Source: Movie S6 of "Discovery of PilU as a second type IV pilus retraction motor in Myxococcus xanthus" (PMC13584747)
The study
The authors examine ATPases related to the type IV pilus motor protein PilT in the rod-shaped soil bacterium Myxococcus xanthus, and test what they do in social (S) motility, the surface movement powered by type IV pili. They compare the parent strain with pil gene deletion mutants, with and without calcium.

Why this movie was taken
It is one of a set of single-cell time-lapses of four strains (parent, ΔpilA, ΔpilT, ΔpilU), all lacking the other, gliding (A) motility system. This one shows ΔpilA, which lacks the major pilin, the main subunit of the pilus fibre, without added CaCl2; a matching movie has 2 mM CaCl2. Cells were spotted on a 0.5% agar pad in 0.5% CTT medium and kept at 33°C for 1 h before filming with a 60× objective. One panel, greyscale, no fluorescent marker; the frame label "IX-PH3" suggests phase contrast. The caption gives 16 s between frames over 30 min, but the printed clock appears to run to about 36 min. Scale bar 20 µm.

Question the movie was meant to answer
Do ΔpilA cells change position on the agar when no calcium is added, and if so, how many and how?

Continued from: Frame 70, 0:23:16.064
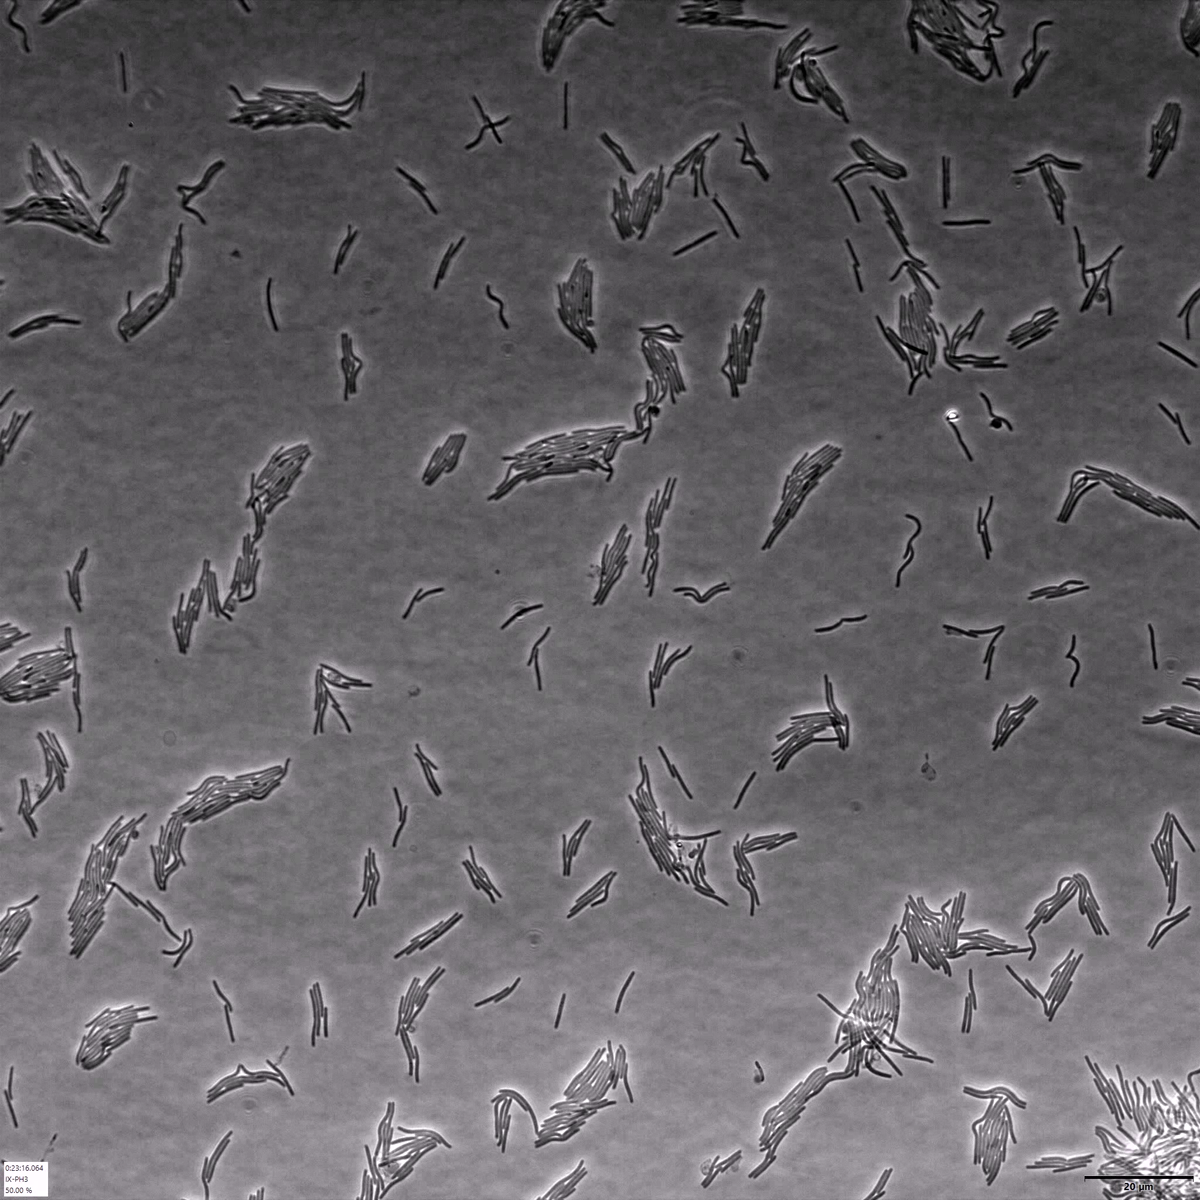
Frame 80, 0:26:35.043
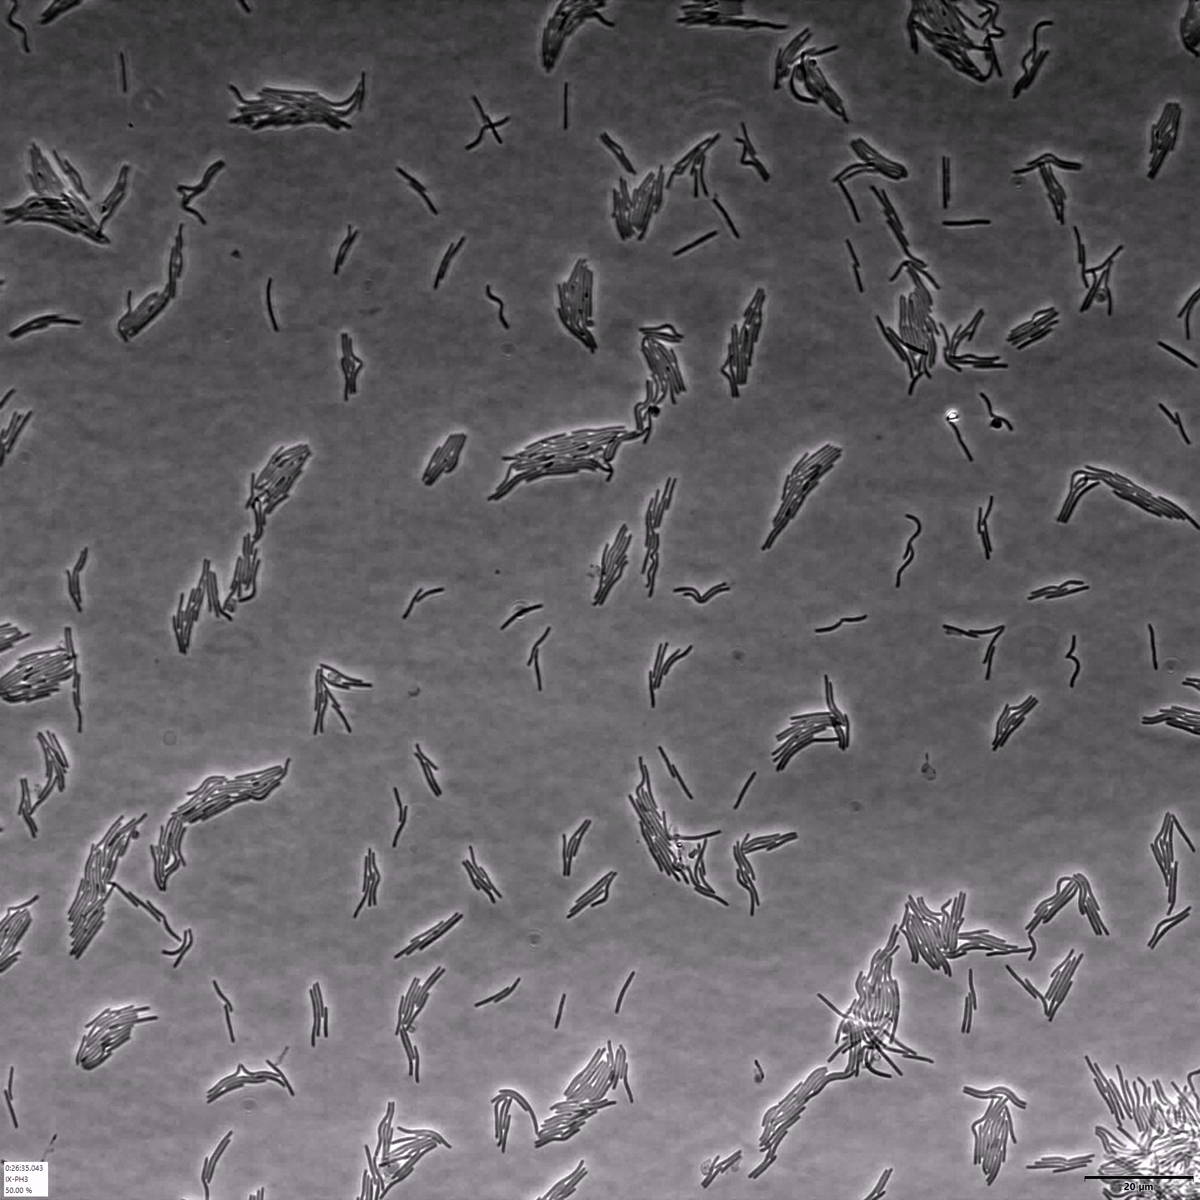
The ΔpilA cells still do not travel over these 3 min 19 s. Lone rods and the hooked end of the chain leaving a raft keep their positions, and no cell makes an excursion and returns. The count of cells crossing the agar stays at zero, and a limit of about one cell width over 26 minutes puts the average net speed of lone rods at no more than about 0.02 µm per minute.

Growth continues to reshape the groups. A looped cell at the bend of one chain and an arch above another raft bow outward by a further 0.1–0.2 µm with their ends fixed, and at about 26:00 a bulging edge cell of one raft breaks into two offset halves, probably at a division. The cells' stillness is therefore a loss of propulsion and not of growth.

This sets a floor for the other strains. PilT and related ATPases such as PilU are thought to act on the pilus, so without pilin they have no fibre to work on. If ΔpilT or ΔpilU cells move under the same conditions, that movement probably depends on pilin, although the exopolysaccharide shortage known in pilA mutants could also contribute.

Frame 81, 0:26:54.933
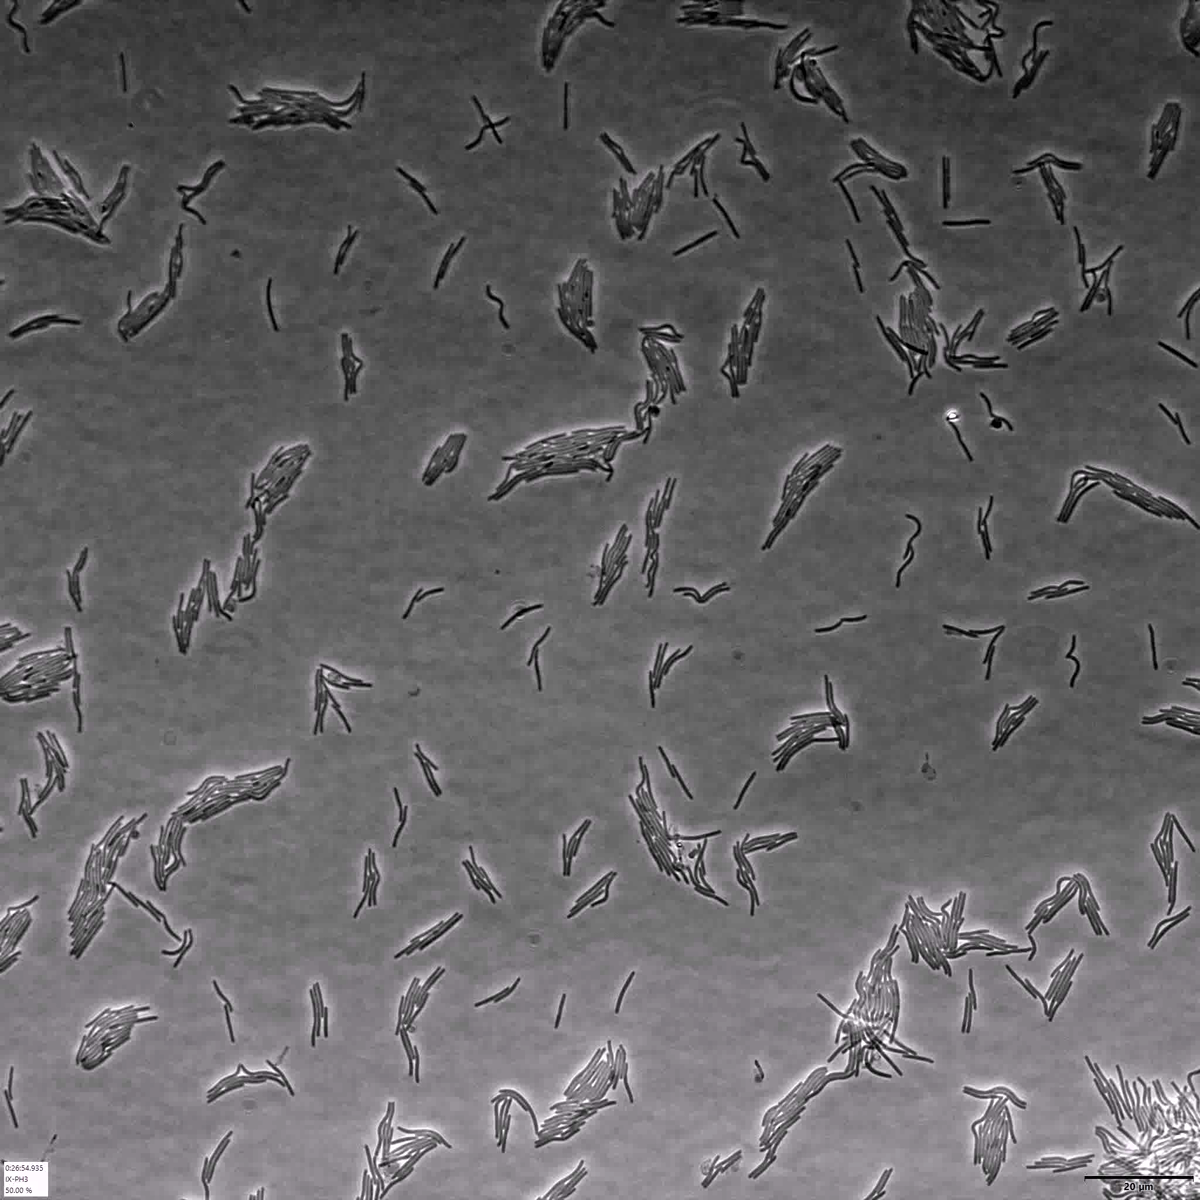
The ΔpilA cells do not visibly move over these 20 s. Lone rods, the arched chain beside the raft, the V-shaped pairs and the rods splayed across the raft junction keep their positions, bends and crossings, so the count of clearly resolved travelling cells stays at zero. The interval mainly argues again against sudden tugs, and it leaves the limit on slow travel essentially unchanged.

The cells may not lack the whole pilus apparatus. In other work, genetic evidence indicates that the envelope-spanning *M. xanthus* machine exists even without the filament (PMC3724824). Fibre growth is primed by a short complex of four minor pilins, PilY1 and the major pilin itself, to whose base more PilA is then added (PMC8833165). Without PilA that primer is itself incomplete and cannot lengthen into a fibre that reaches the agar or a neighbour, so any remaining parts are evidently not enough for movement. Phase contrast cannot show whether they are present.

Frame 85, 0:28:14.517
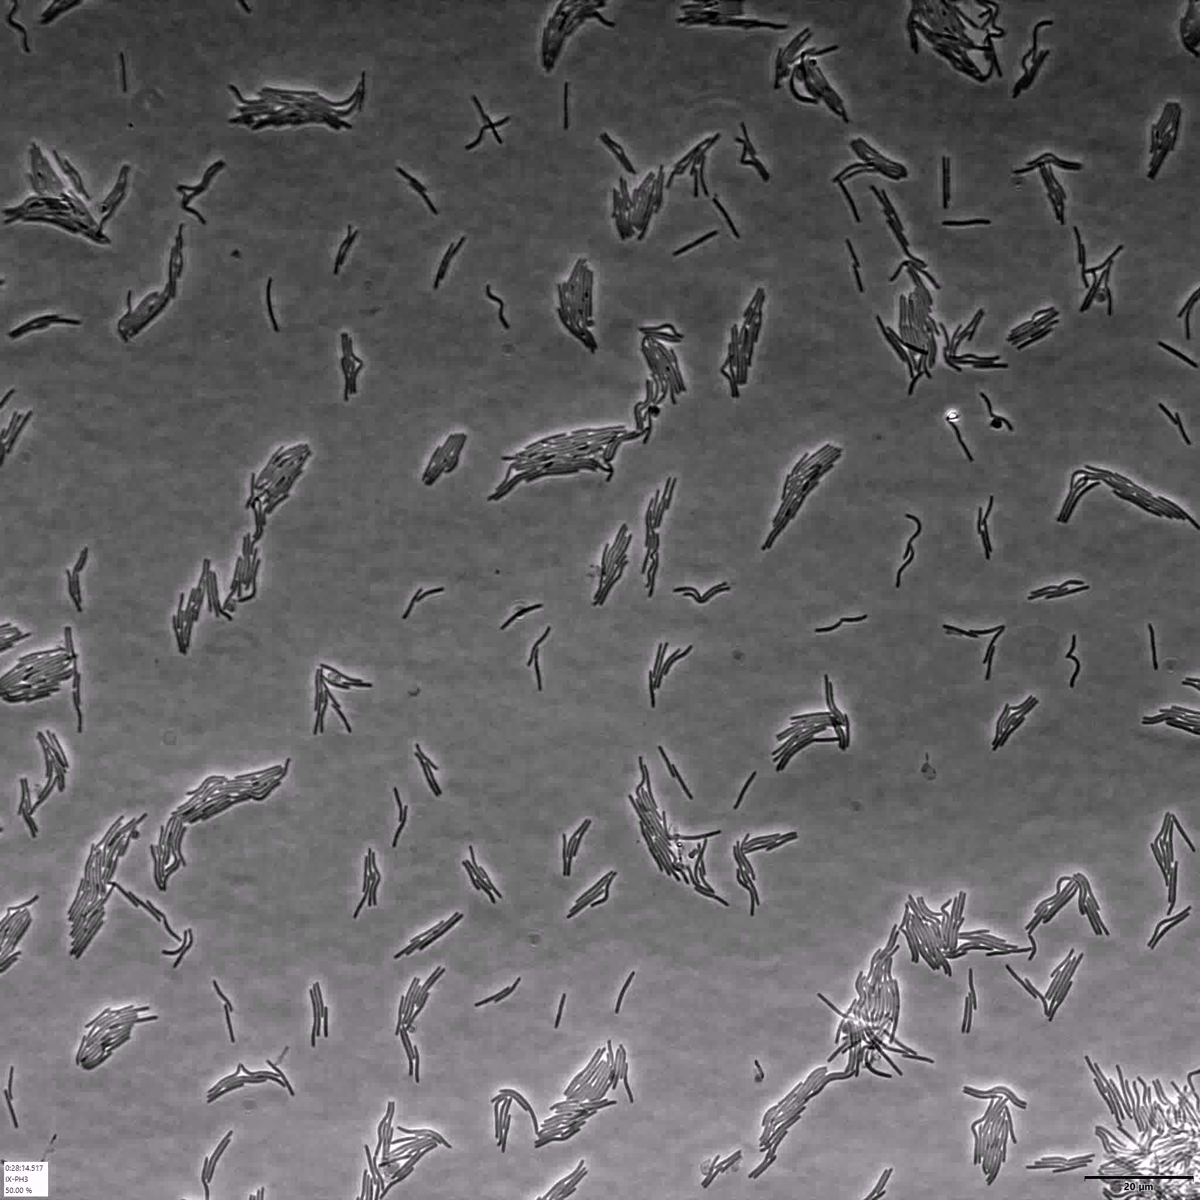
The ΔpilA cells stay put for another 80 s. Lone rods, V-shaped pairs, the long raft's projecting cells and the hooked chain keep their positions, bends and contacts, and none swings out and returns. The count of clearly resolved travelling cells remains zero. A cell moving steadily at even 1 µm per minute would have shifted more than its own width.

Stillness here also bears on what calcium could do in the matching movie. In other work, some *M. xanthus* PilY1 proteins need calcium to support pilus formation, so low calcium can itself limit pili. These cells, however, lack the subunit that such a complex would help build into a fibre, so calcium acting by that route should not rescue them. It could still alter adhesion, making any passive shift there worth distinguishing from directed travel. This movie alone cannot separate low calcium from missing pilin as the cause of immobility.

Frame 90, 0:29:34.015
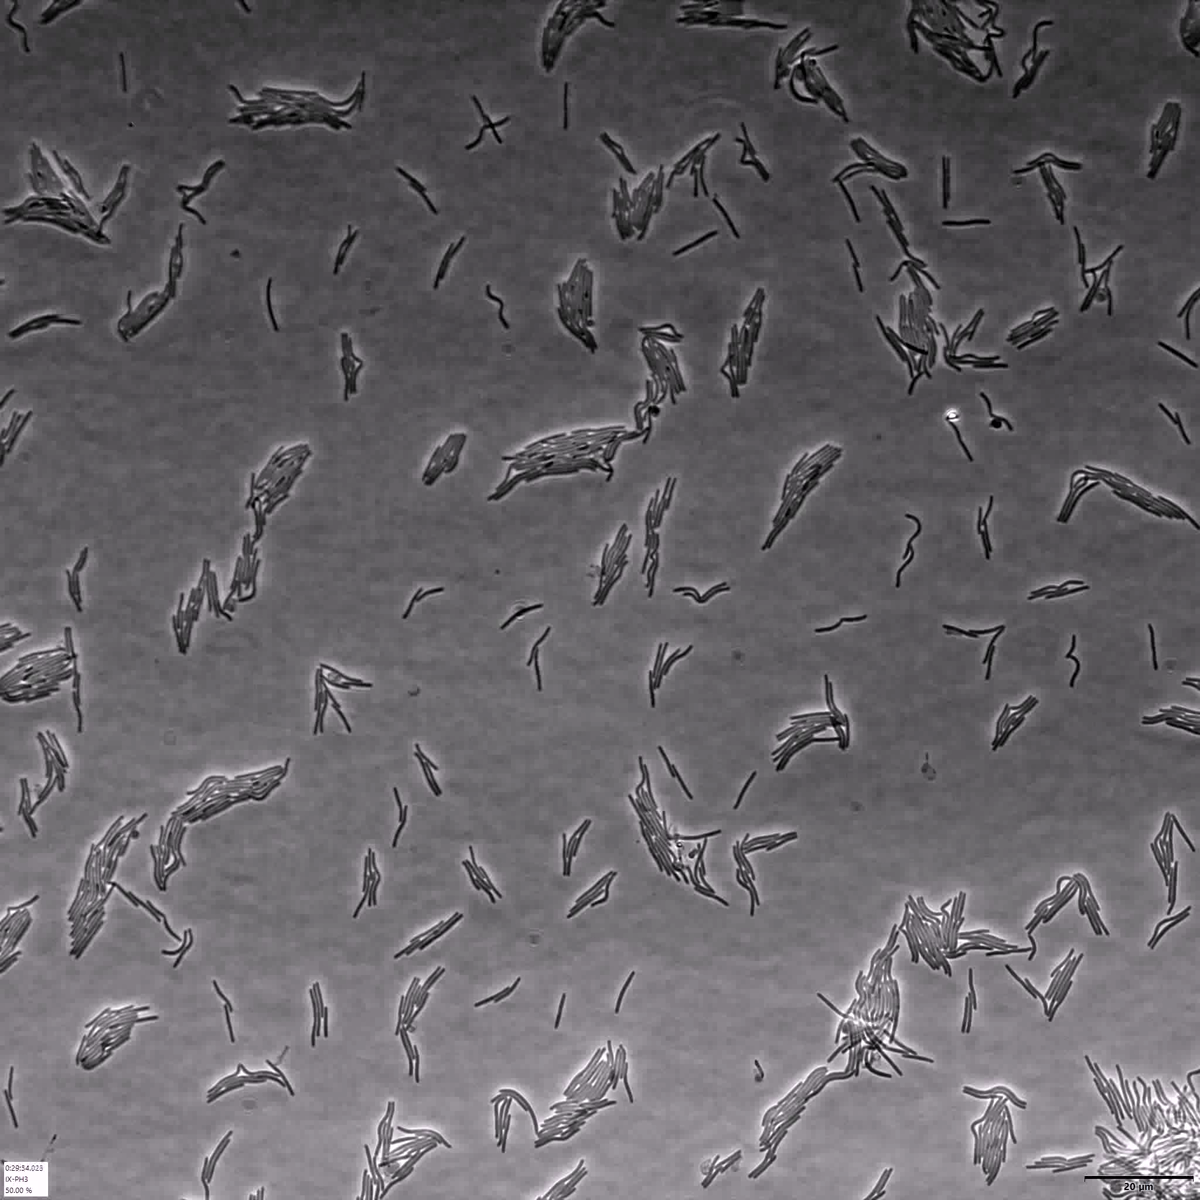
The ΔpilA cells still do not travel over roughly another minute and a half. Lone rods, the splayed fan of cells, hinged pairs and the outer end of the hooked chain keep their positions and contacts, and none swings out and returns. The count of clearly resolved moving cells stays at zero after nearly half an hour, as expected without a fibre to extend and retract.

The cells are nevertheless growing. Well-separated rods and pairs have lengthened at about 7–9% per hour, equivalent to a doubling time of roughly 8–10 h, and bows in chains and raft edges have deepened over the record. At that pace about 4–5% of the population would divide in half an hour, so the handful of sudden partings already seen at raft edges and joints is about what slow growth should give. Most divisions within tight rafts would barely change the outline and could be missed. Because the cells grow and divide but do not travel, their immobility is better explained by missing propulsion than by poor health.

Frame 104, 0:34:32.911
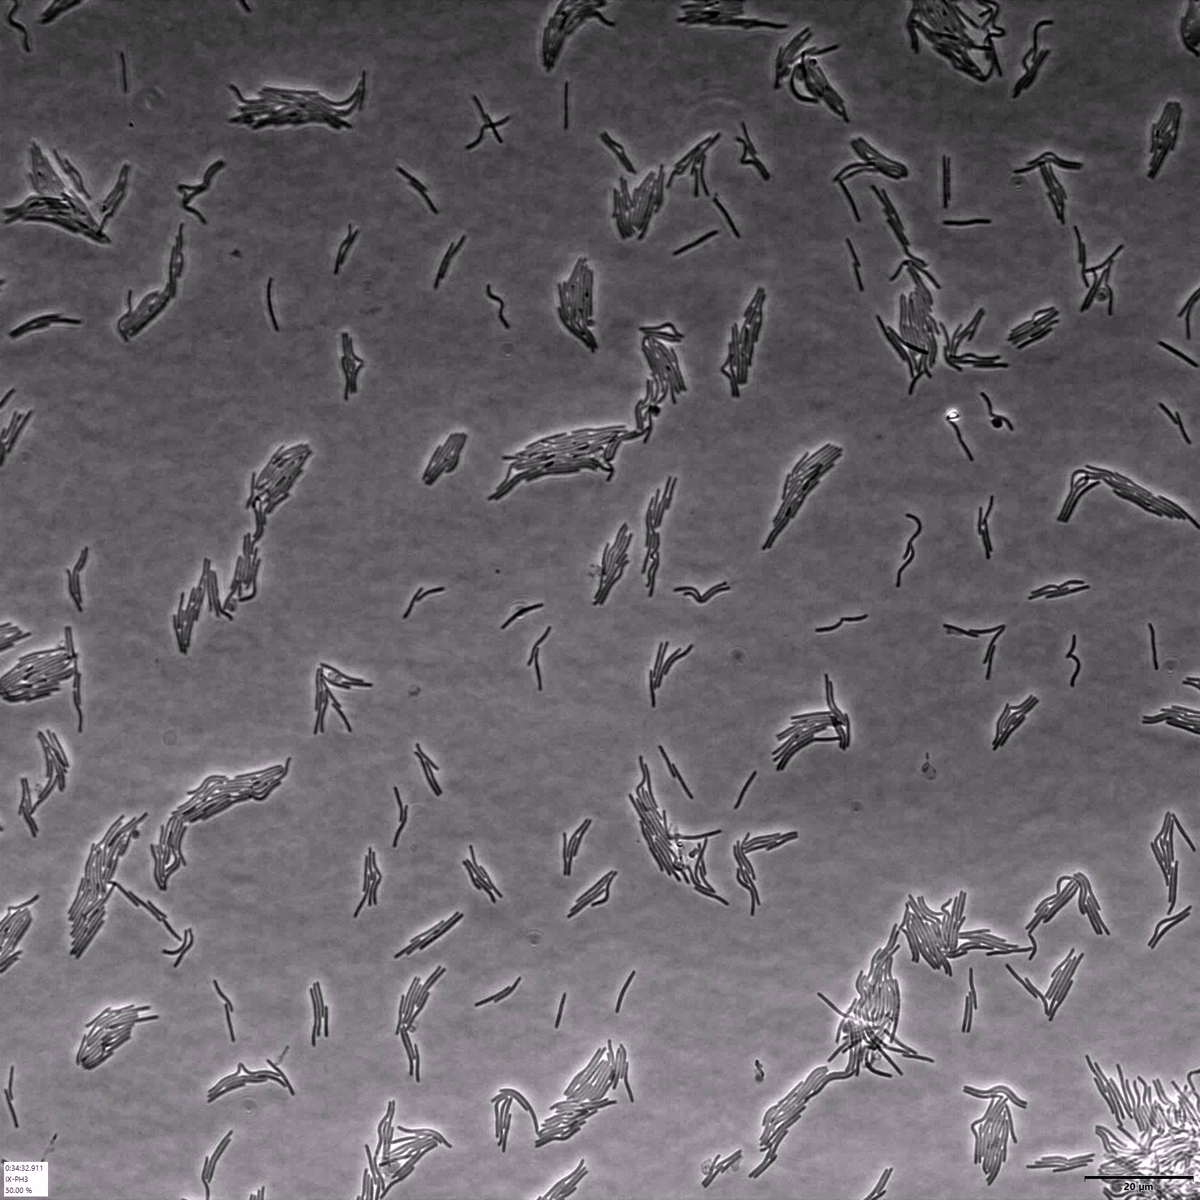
No ΔpilA cell travels across the agar over these nearly five minutes, but the thin chain bridging out from a raft gives way at one of its joints. The joint had been kinking, and at about 34:10–34:30 the two linked cells slip past each other, so that the kink disappears and their tips lie side by side. The hooked outer end stays where it was. A pull along the chain would straighten or drag it; a lengthening chain held at both ends should instead buckle and slip at its weakest contact, which is what happens. Growth is therefore the likelier cause.

Lone rods, V-shaped pairs and the splayed fan stay in place. A cell moving steadily at 1 µm per minute would have gone most of a body length, so the count of travelling cells stays at zero. Without pilin, any remaining motor ATPases have no fibre through which to act on the surface or a neighbour.

The collapsed short rod deteriorates again, gaining a second irregular swelling along its remaining length, probably further envelope failure.

